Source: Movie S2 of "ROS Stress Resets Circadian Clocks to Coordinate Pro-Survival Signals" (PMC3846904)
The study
The authors give cultured mammalian cells short pulses of hydrogen peroxide (H2O2), a reactive oxygen species, and test how the circadian clock and cell survival respond, using light-emitting gene reporters.

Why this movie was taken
It gives a single-cell view to go with recordings from whole cultures. The cells are human osteosarcoma U2OS cells carrying Per2-Luc, a destabilised luciferase driven by the promoter of the clock gene Per2; emitted light reports activity of that promoter. This movie covers the period after a brief H2O2 pulse (millimolar dose, about 10 min; the exact dose for this movie is not stated); a companion movie covers the 2 days before treatment. Single panel, time-lapse bioluminescence on an LV200 microscope, shown in pseudo-colour (no colour scale given). The culture is confluent, but only a small part of the cells express the reporter, so most cells are not visible. The printed clock runs from 00:00 to 004:00:00, read as days:hours:minutes, so 4 days in 193 frames, about 30 min apart. No scale bar.

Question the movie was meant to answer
How does the Per2 reporter signal of individual cells change over the days after an H2O2 pulse, and how do the cells compare with one another in timing?

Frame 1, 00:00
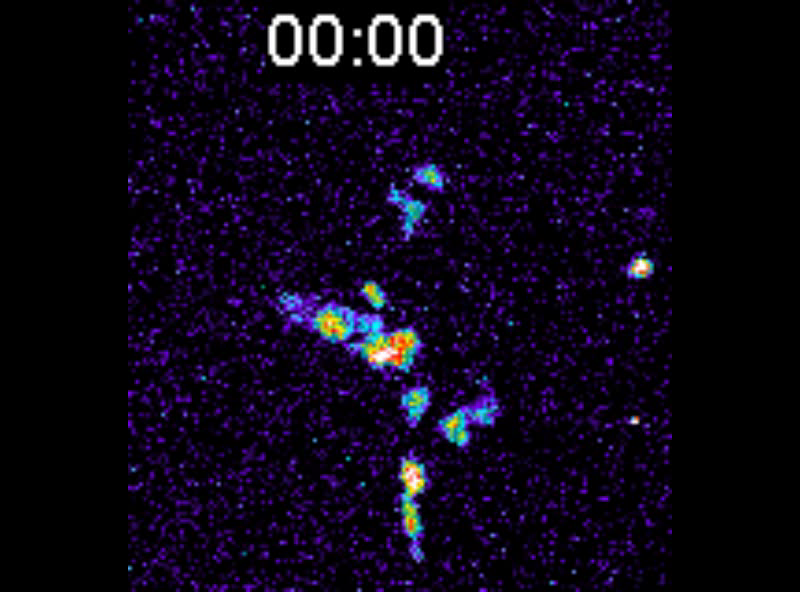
Each U2OS cell runs its own circadian clock. CLOCK and BMAL1 drive Per2 and related genes; PER and CRY proteins accumulate, enter the nucleus and shut that drive off, then are degraded, so the loop restarts about once a day. In these cells the Per2 promoter also makes a short-lived luciferase, so light follows recent promoter activity, provided the cell still has the ATP, oxygen and luciferin the enzyme needs. Clocks in cultured cells are known to drift apart unless a shared stimulus resets them. The experiment asks whether a brief H2O2 pulse, which oxidises proteins and triggers stress signalling, acts as such a stimulus, or instead damps or kills cells.

At the start of this post-pulse record, roughly ten reporter cells are emitting, so they remain metabolically competent and their Per2 promoters are active or were until recently. They lie singly and in touching groups, some drawn out into processes as spread, attached cells would be, within a confluent layer of unseen neighbours. Output differs widely: a central pair and a few others are far brighter than the cells above them. That could reflect different clock phases, but equally different reporter copy number or cell thickness; one frame cannot separate these.

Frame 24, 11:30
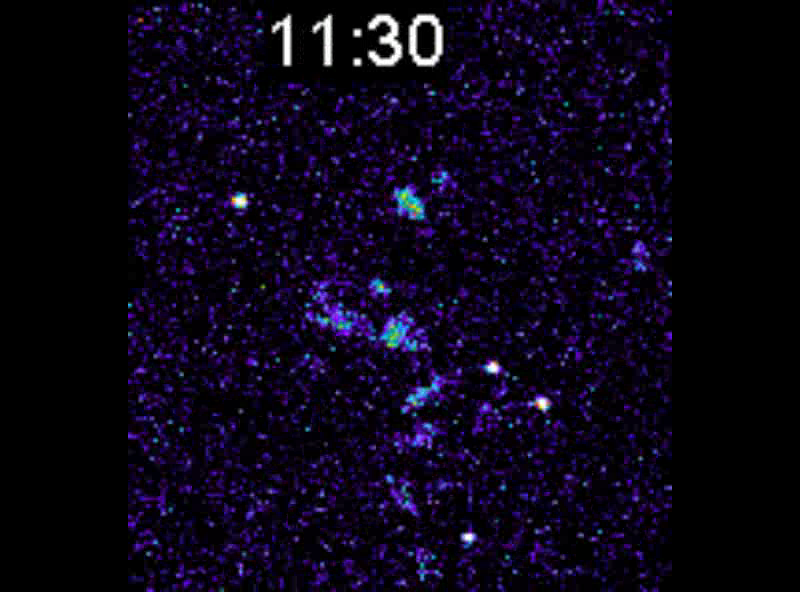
The Per2 promoter is turning down across the whole group. Most cells hold or gain light at first, the upper elongated cell roughly doubling by 4:00 to 6:00, and then fade together; by 11:30 most keep less than half of their early output and several are still sinking. Because the luciferase is destabilised, a fall spread over hours probably tracks declining transcription. PER and CRY accumulating on CLOCK-BMAL1 could cause it. So could the end of an acute stress response: in mouse fibroblasts a heat-shock pulse drives a brief, HSF1-dependent Per2 surge before the circadian rhythm appears (PMC3168500).

The cells are near one another in timing but not identical: the lower pair declines from the start, the small topmost cell is almost at background by 10:30, and the upper elongated cell beside it is among the last to fade. So some of the initial brightness differences did reflect timing.

A shared decline fits clocks aligned by the pulse, but falling ATP or luciferin could also dim every cell. Most cells remain faintly detectable, and several shift or change shape, which argues against mass death; a later shared rebound would favour the clock. The sharp points that come and go are detector hits, not cells.

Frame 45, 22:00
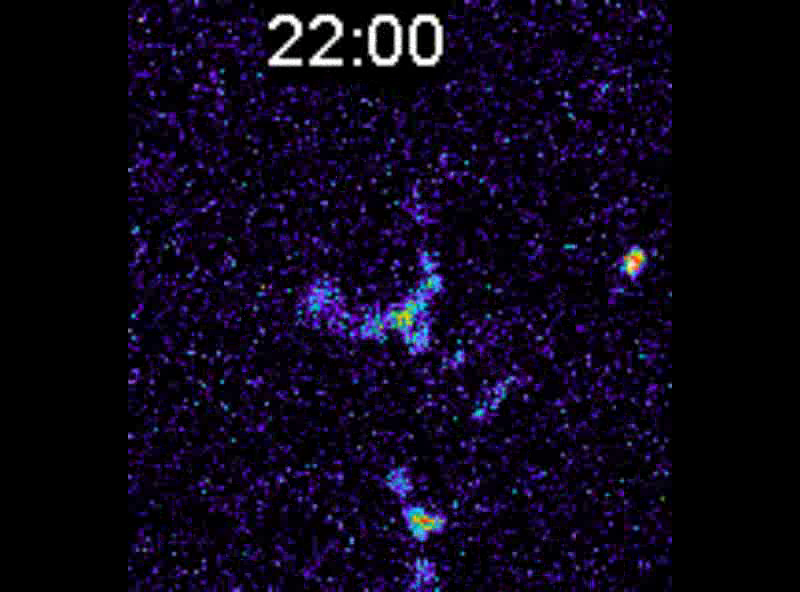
The Per2 promoter is switching back on in about half of these cells, the rebound that favours a working clock over lasting damage. As PER and CRY are degraded, CLOCK-BMAL1 is probably released to drive Per2 again. The group is darkest at about 12:00. The central cell and the lower cells then brighten, slowly at first and faster after 18:00, and the isolated cell at the side climbs steadily from about 15:00, from near background to among the brightest by 22:00. Exhausted luciferin cannot explain this recovery, although regained ATP could contribute.

The cells are loosely rather than perfectly aligned. The upper elongated cell was still falling at 11:30, so the low noted then was not yet its trough; it stays dim at 22:00, and the small topmost cell is lost in background from about 13:00. A cell below the centre also nearly vanishes by about 18:00, and a neighbour of it returns only after 21:00. Such lags probably reflect different phases, but weaker output after oxidative stress is possible.

The central cell extends a process, and a cell from just below the centre migrates down to join the lower group, so they remain alive and motile.

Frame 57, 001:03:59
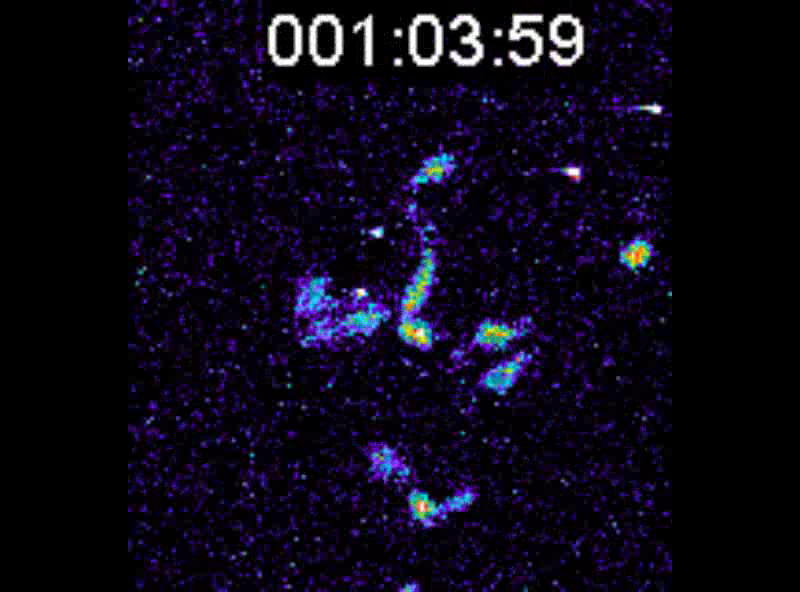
The Per2 promoter is now active in most reporter cells, because late cells have joined the rebound. Of the two cells beside and below the central group, the lower climbs steadily from about 21:30 and the upper mainly between 24:00 and 26:00. The small topmost cell, lost since about 13:00, reappears at about 24:00 and keeps brightening; it is the upper cell from here on. Judging by position, it is not the elongated cell beneath it, because both are faintly visible in separate places around 24:00. That elongated cell reaches its trough only at about 25:00 and has barely risen by 28:00. Having been the last to fade, it is also the last to rise, which suggests a delayed clock phase rather than lasting oxidative damage. The isolated side cell, already high at 22:00, gains only slowly.

A rise in almost every cell within about a day is what a circadian loop predicts, with CLOCK-BMAL1 again driving Per2. The staggered onsets, up to about 15 hours apart, are harder to explain by a change in the shared medium. They show loose alignment, but without the pre-pulse record cannot show that H2O2 caused it.

The "central cell" now resolves into an elongated and a compact body, so the earlier process may have belonged to a neighbour; division is unproven.

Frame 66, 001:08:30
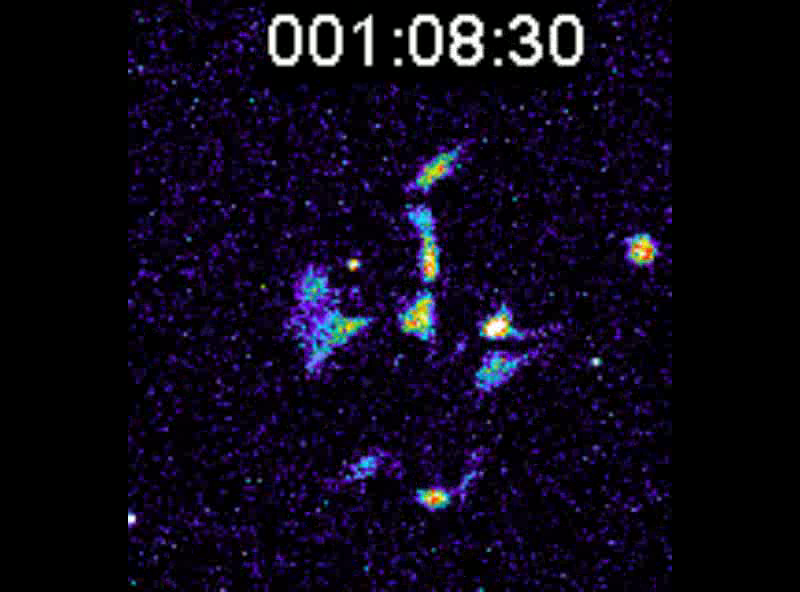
The Per2 promoter is near its crest in most of these cells, with CLOCK-BMAL1 drive about balanced by repression from PER and CRY: the group's total light levels off between 30:00 and 32:00. The upper cell goes on brightening, as does the inner cell of the broad group beside the centre, while the central cells hold a high plateau. The slowest cell, probably the elongated one beneath the upper cell, finally rises between 28:00 and 31:00 as a dim body touching the elongated central cell, although a process of that neighbour could look the same. The isolated side cell, which rose early, has not yet clearly begun to fall.

The compact lower cell turns down first. It crests at about 30:30 and loses roughly a fifth of its light by 32:30. Its leftmost neighbour stretches into a thin arc and looks dimmer, but its total light drops less than its brightness, so spreading accounts for part of that. The reverse caution applies to the upper cell of the pair beside the centre: its body becomes the brightest in the field while drawing in, so compaction adds to rising transcription.

The elongated central cell pulls away from its compact neighbour, leaving a gap by about 32:30, which supports two separate, motile cells; their kinship remains unknown.

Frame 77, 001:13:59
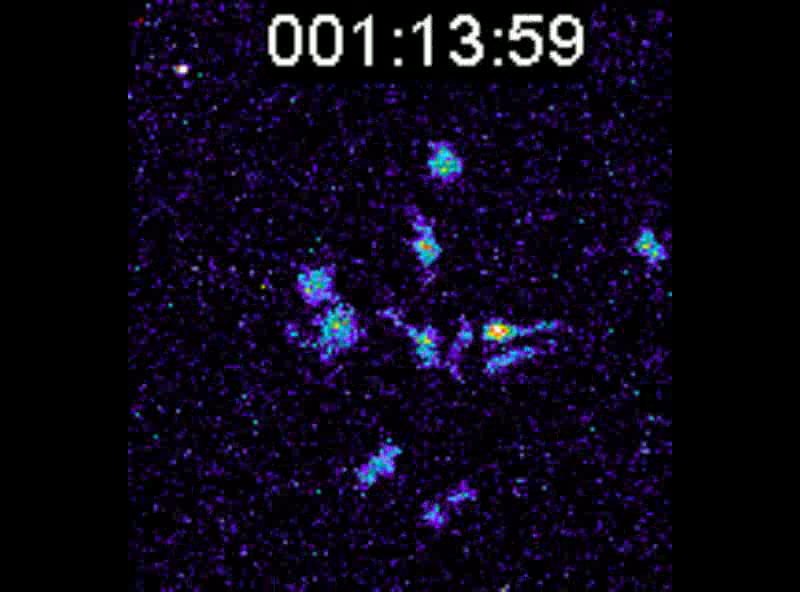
The Per2 promoter is turning down again in most of these cells, as expected if newly made PER and CRY are once more repressing CLOCK-BMAL1. The compact lower cell, already fading, leads the decline and sinks to about a quarter of its crest by 38:00. The upper cell dims while rounding up, so spreading cannot explain its loss. The side cell fades steadily from about 33:30 and loses nearly half its light by 38:00, whereas the compact central cell holds until about 36:00 before fading. A second decline, a little over a day after the first, supports continued cycling, with crests that fall within a few hours of one another in most cells.

The brightest cell of the pair stays high until about 37:00. Beside it, a weak body brightens to about 36:00 before fading, probably a late-phase cell, though it could be a process of its neighbour.

The leftmost lower cell recovers between 33:30 and 37:00, so its earlier dimming was not the onset of lasting repression. The broad group resolves into two cells that keep a modest, fairly steady output.

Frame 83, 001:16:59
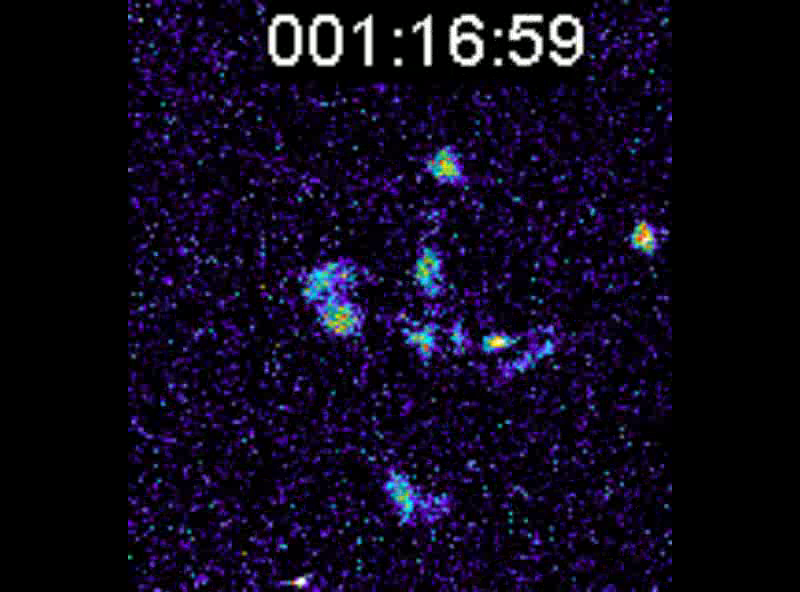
The Per2 promoter keeps falling in part of the group while other cells hold a middling output, so repression by PER and CRY is staggered and the second low is still developing. The compact central cell and the brightest cell of the pair go on losing light; the latter loses most of its lead by about 40:00 as its long process disappears, though its compact body remains bright. The upper cell and the elongated central cell change little. The side cell goes the other way, brightening as it draws in, so its earlier fade was not the start of lasting repression. Because the background grain also brightens, display rescaling may exaggerate that gain and hide slow declines elsewhere.

The compact lower cell stays near background, while the leftmost lower cell pivots and migrates until the two nearly touch, still unequal in output. A central cell also loses its thin process by about 39:30. Such remodelling shows the cells remain active well over a day after H2O2.

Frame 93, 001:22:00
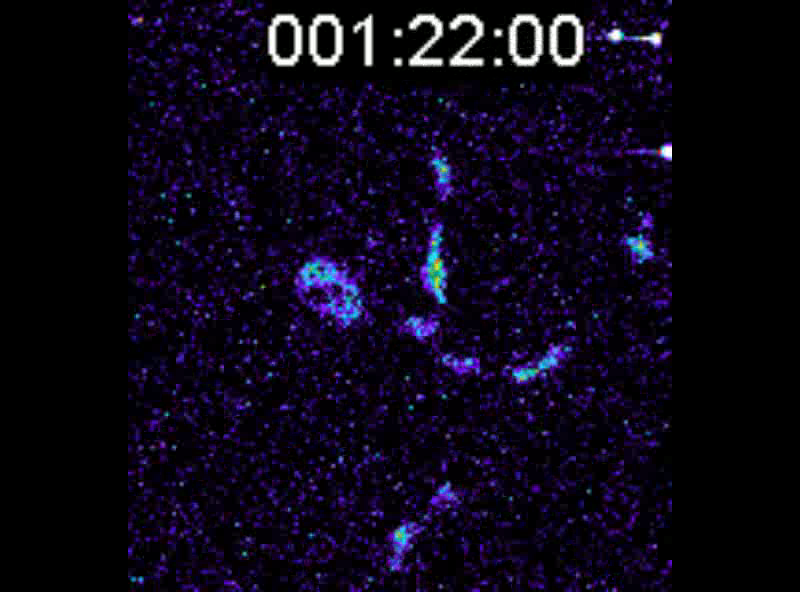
The Per2 promoter is now low in most of these cells, and the group's light has dropped to about a third of its crest, probably through further repression by PER and CRY. The upper cell weakens and narrows by 46:00, and the side cell, a late holder, stays bright to about 45:00 before fading. Background grain falls between 41:00 and 42:00, so rescaling may account for part of the initial drop, but not the side cell's later fade.

The elongated central cell goes against this trend. It brightens between about 43:30 and 45:00 while extending a process toward the upper cell, then stretches into a thin spindle. It may be entering the next Per2 rise early, though changing thickness could contribute.

The formerly brightest cell of the pair loses its compact, bright body by 43:30. The pair then spreads into a shared arc, which separates into two by 46:00; thinning may exaggerate its loss. The lower cells also move apart, so the cells remain motile through this low.

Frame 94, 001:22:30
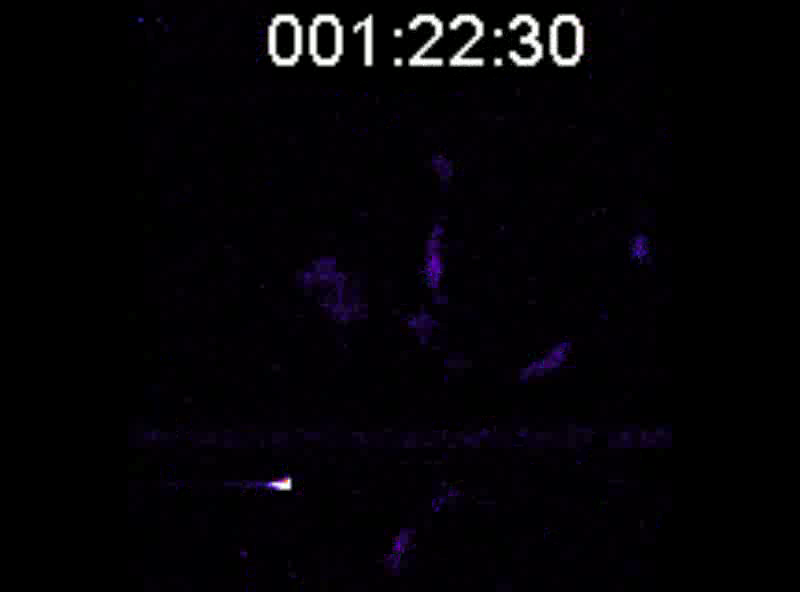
The Per2 promoter probably did not change much in this half hour, although every cell appears to go almost dark at once. Clock repression could not do this: even if PER and CRY stopped transcription completely, the existing luciferase and its mRNA would take longer to decay, and cells with scattered phases would not drop in the same step. A sudden loss of ATP or oxygen could dim all the cells together, but it would not also remove the background grain between them, so a change in detection or display scaling is the likelier cause.

The cells keep their places and broadly their order. The elongated central cell still leads, the side cell and the right-hand cell of the separated pair remain visible, and that cell's partner is nearly lost, as expected for an already weak emitter. This frame therefore gives no evidence of death or of a deeper trough, and it cannot show whether the central cell's early rise continues.

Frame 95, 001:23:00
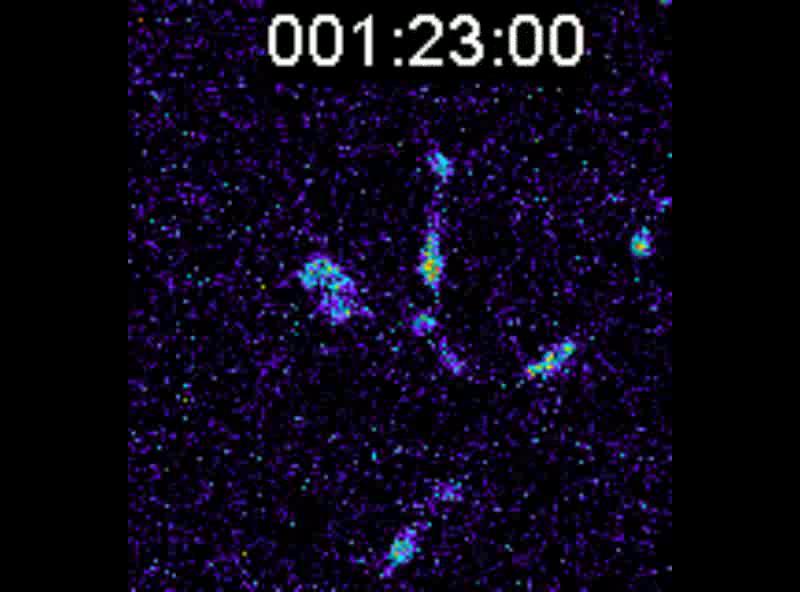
The Per2 promoter stays low and nearly steady in most cells through this hour, and the apparent blackout was not a cellular event. Every cell regains its light within one 30-minute step, together with the grain between cells. Phase-scattered clocks could not restart transcription and rebuild luciferase in unison that fast, and restored ATP or oxygen would not brighten cell-free background. The intense detector hit among the lower cells at 46:30 is now gone; it probably forced the display to rescale.

The right-hand cell of the separated pair is the exception. Its light has nearly doubled since 46:00, more than the slight gain in background grain, while the upper, elongated central and broad cells are no brighter than before. CLOCK-BMAL1 drive is probably returning there first, about a day after that cell's previous rise. The leftmost lower cell gains slightly and may be following.

The cells return in the same places with much the same shapes, so none has died or detached. The dim partner in the separated pair is visible again as a thin body, confirming that it was only below display threshold. The elongated central cell keeps its process toward the upper cell, but its early rise is not advancing.

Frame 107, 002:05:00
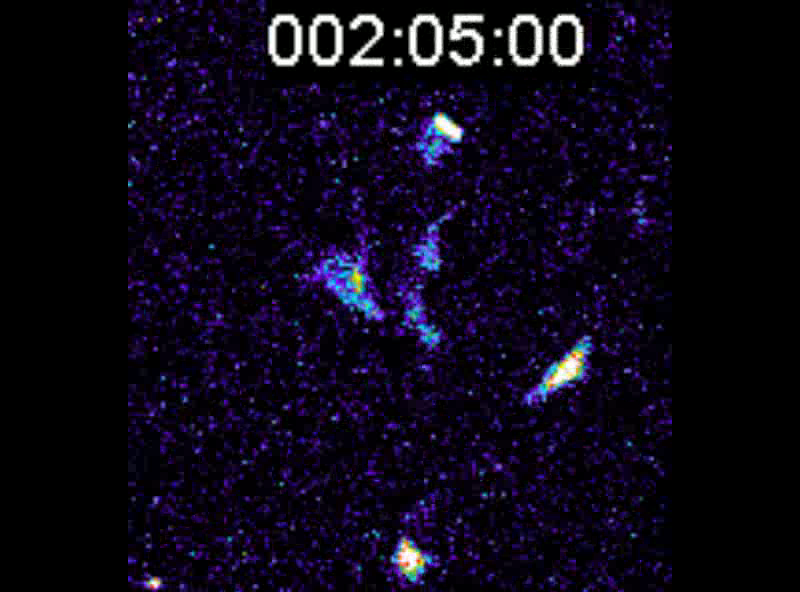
The Per2 promoter is in its third rise in some cells while others are still falling, so the cells now differ more plainly in phase or output. The right-hand cell of the separated pair keeps climbing from 47:00 to become very bright, about 26 hours after that cell's earlier rise, as expected if CLOCK-BMAL1 is again escaping PER and CRY repression. The leftmost lower cell brightens over the same hours while rounding up; its total light grows several-fold, so compaction alone cannot explain it.

The side cell sinks almost to background, and the elongated central cell dims to a weak body with a thin process. That cell's earlier brightening therefore did not lead into this rise, correcting my suggestion that it was entering early. Opposite trends in one dish rule out medium or display changes as the sole cause.

The pair's dim left-hand body drifts away from its bright partner and touches the compact central cell by about 50:00, both still weak. The broad group dips until about 50:00, then partly recovers while reaching toward the central cells, and the upper cell recovers modestly. The lower cells' dim partner is nearly lost; low promoter activity or damage could explain that.

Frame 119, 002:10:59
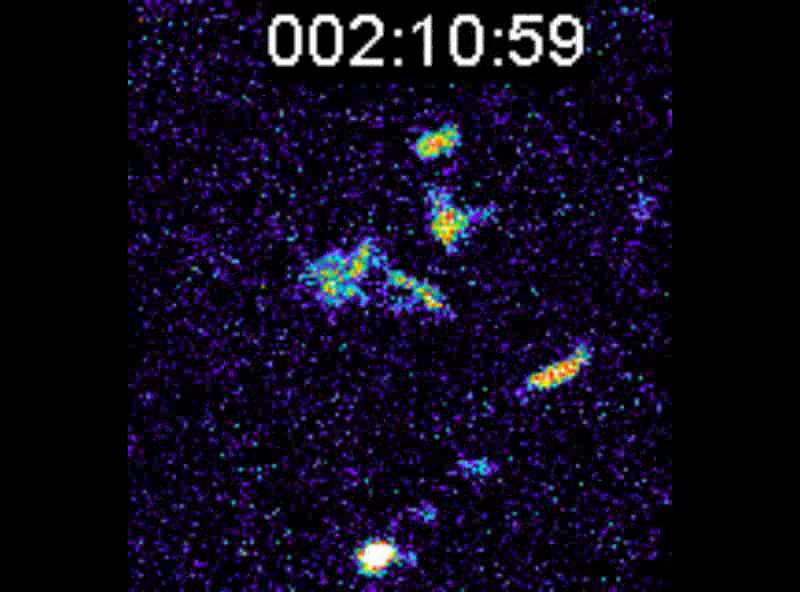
The Per2 promoter is now turning on in the cells that lagged, so the third rise spreads through most of the group. The upper cell climbs throughout, its light roughly doubling between 54:00 and 58:00, and the two central cells, still weak at about 55:00, are clearly brighter by 58:00. CLOCK-BMAL1 is probably escaping PER and CRY repression here, roughly a day after these cells' last high output. Background grain stays flat until about 58:00 and strengthens only afterward, so display rescaling may exaggerate the last part of the gain but not its start. Nor can it explain the right-hand cell of the separated pair, which loses light after about 56:00 and may be passing its crest.

The leftmost lower cell stays intense, while the side cell remains near background, either late in phase or weak in output. Two faint bodies become visible near the lower cell; one may be its dim partner, which would argue against that cell's death.

The elongated central cell bends and branches before brightening, so shape may add to its peak brightness, but it remains active more than two days after H2O2.

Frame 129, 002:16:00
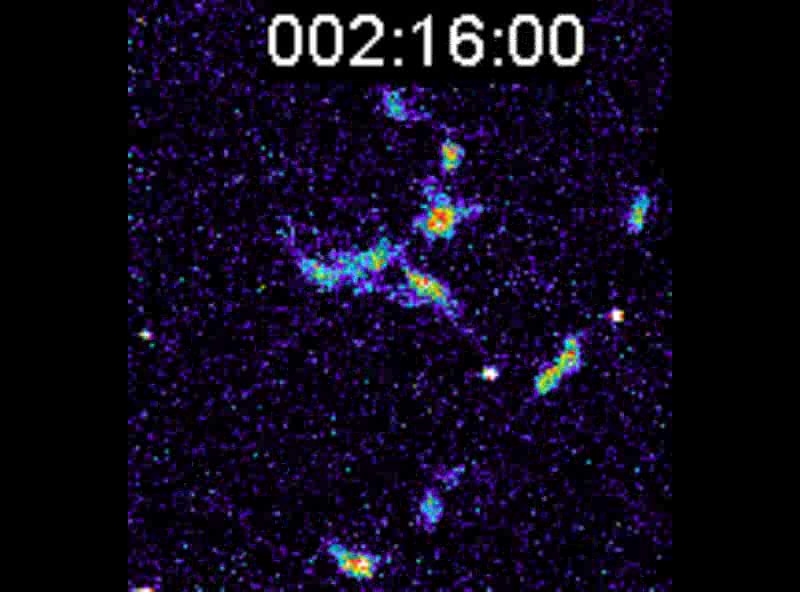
The cells have moved to different parts of the Per2 cycle: some pass their crest while the slowest begin to rise. The side cell climbs from near background after about 59:00 and is clear by 64:00 although background grain is low, so it was probably late in phase rather than permanently weakened. The dim body nearest the leftmost lower cell also strengthens. Meanwhile that lower cell loses about a third of its light from 60:30 to 64:00, although its saturated core looks intense until about 63:00, and the right-hand cell of the separated pair also fades, as expected if PER and CRY are again repressing CLOCK-BMAL1. The lower cell elongates too, but a steady loss of total light is more than thinning would give. The two central cells reach a high plateau.

The upper cell elongates by 60:30 and resolves into two bodies by 61:30, which then move apart. Division would fit that speed, but their unequal light also allows two overlapping cells separating or one stretched cell. The broad group draws out into a long band and dims, perhaps partly through thinning.

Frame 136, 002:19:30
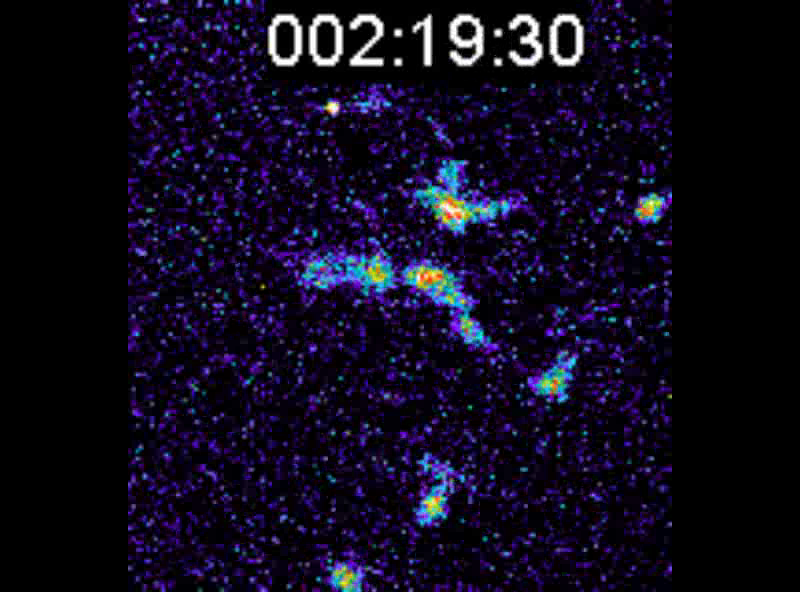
The Per2 cycle keeps dividing these cells into late risers and cells going down. The side cell stays well above its output at 64:00, and the late lower body brightens modestly. Both hold that gain at 67:30 after background grain has fallen back, so their promoters are probably still escaping PER and CRY repression, although the side cell also rounds up. The leftmost lower cell weakens while becoming more compact, so spreading no longer explains its loss; renewed repression is likelier, though it also nears the edge of the field. The right-hand cell of the former pair fades only modestly as it shortens.

The two bodies from the upper cell both dim. The upper one thins to a faint streak, while the other moves down to touch the nearer central cell. Their shared decline fits sisters with a common phase but does not prove division.

Both central cells remain high; their brief peak near 65:00 to 66:00 coincides with stronger grain, so it may be rescaling. Both extend processes, showing continued motility.

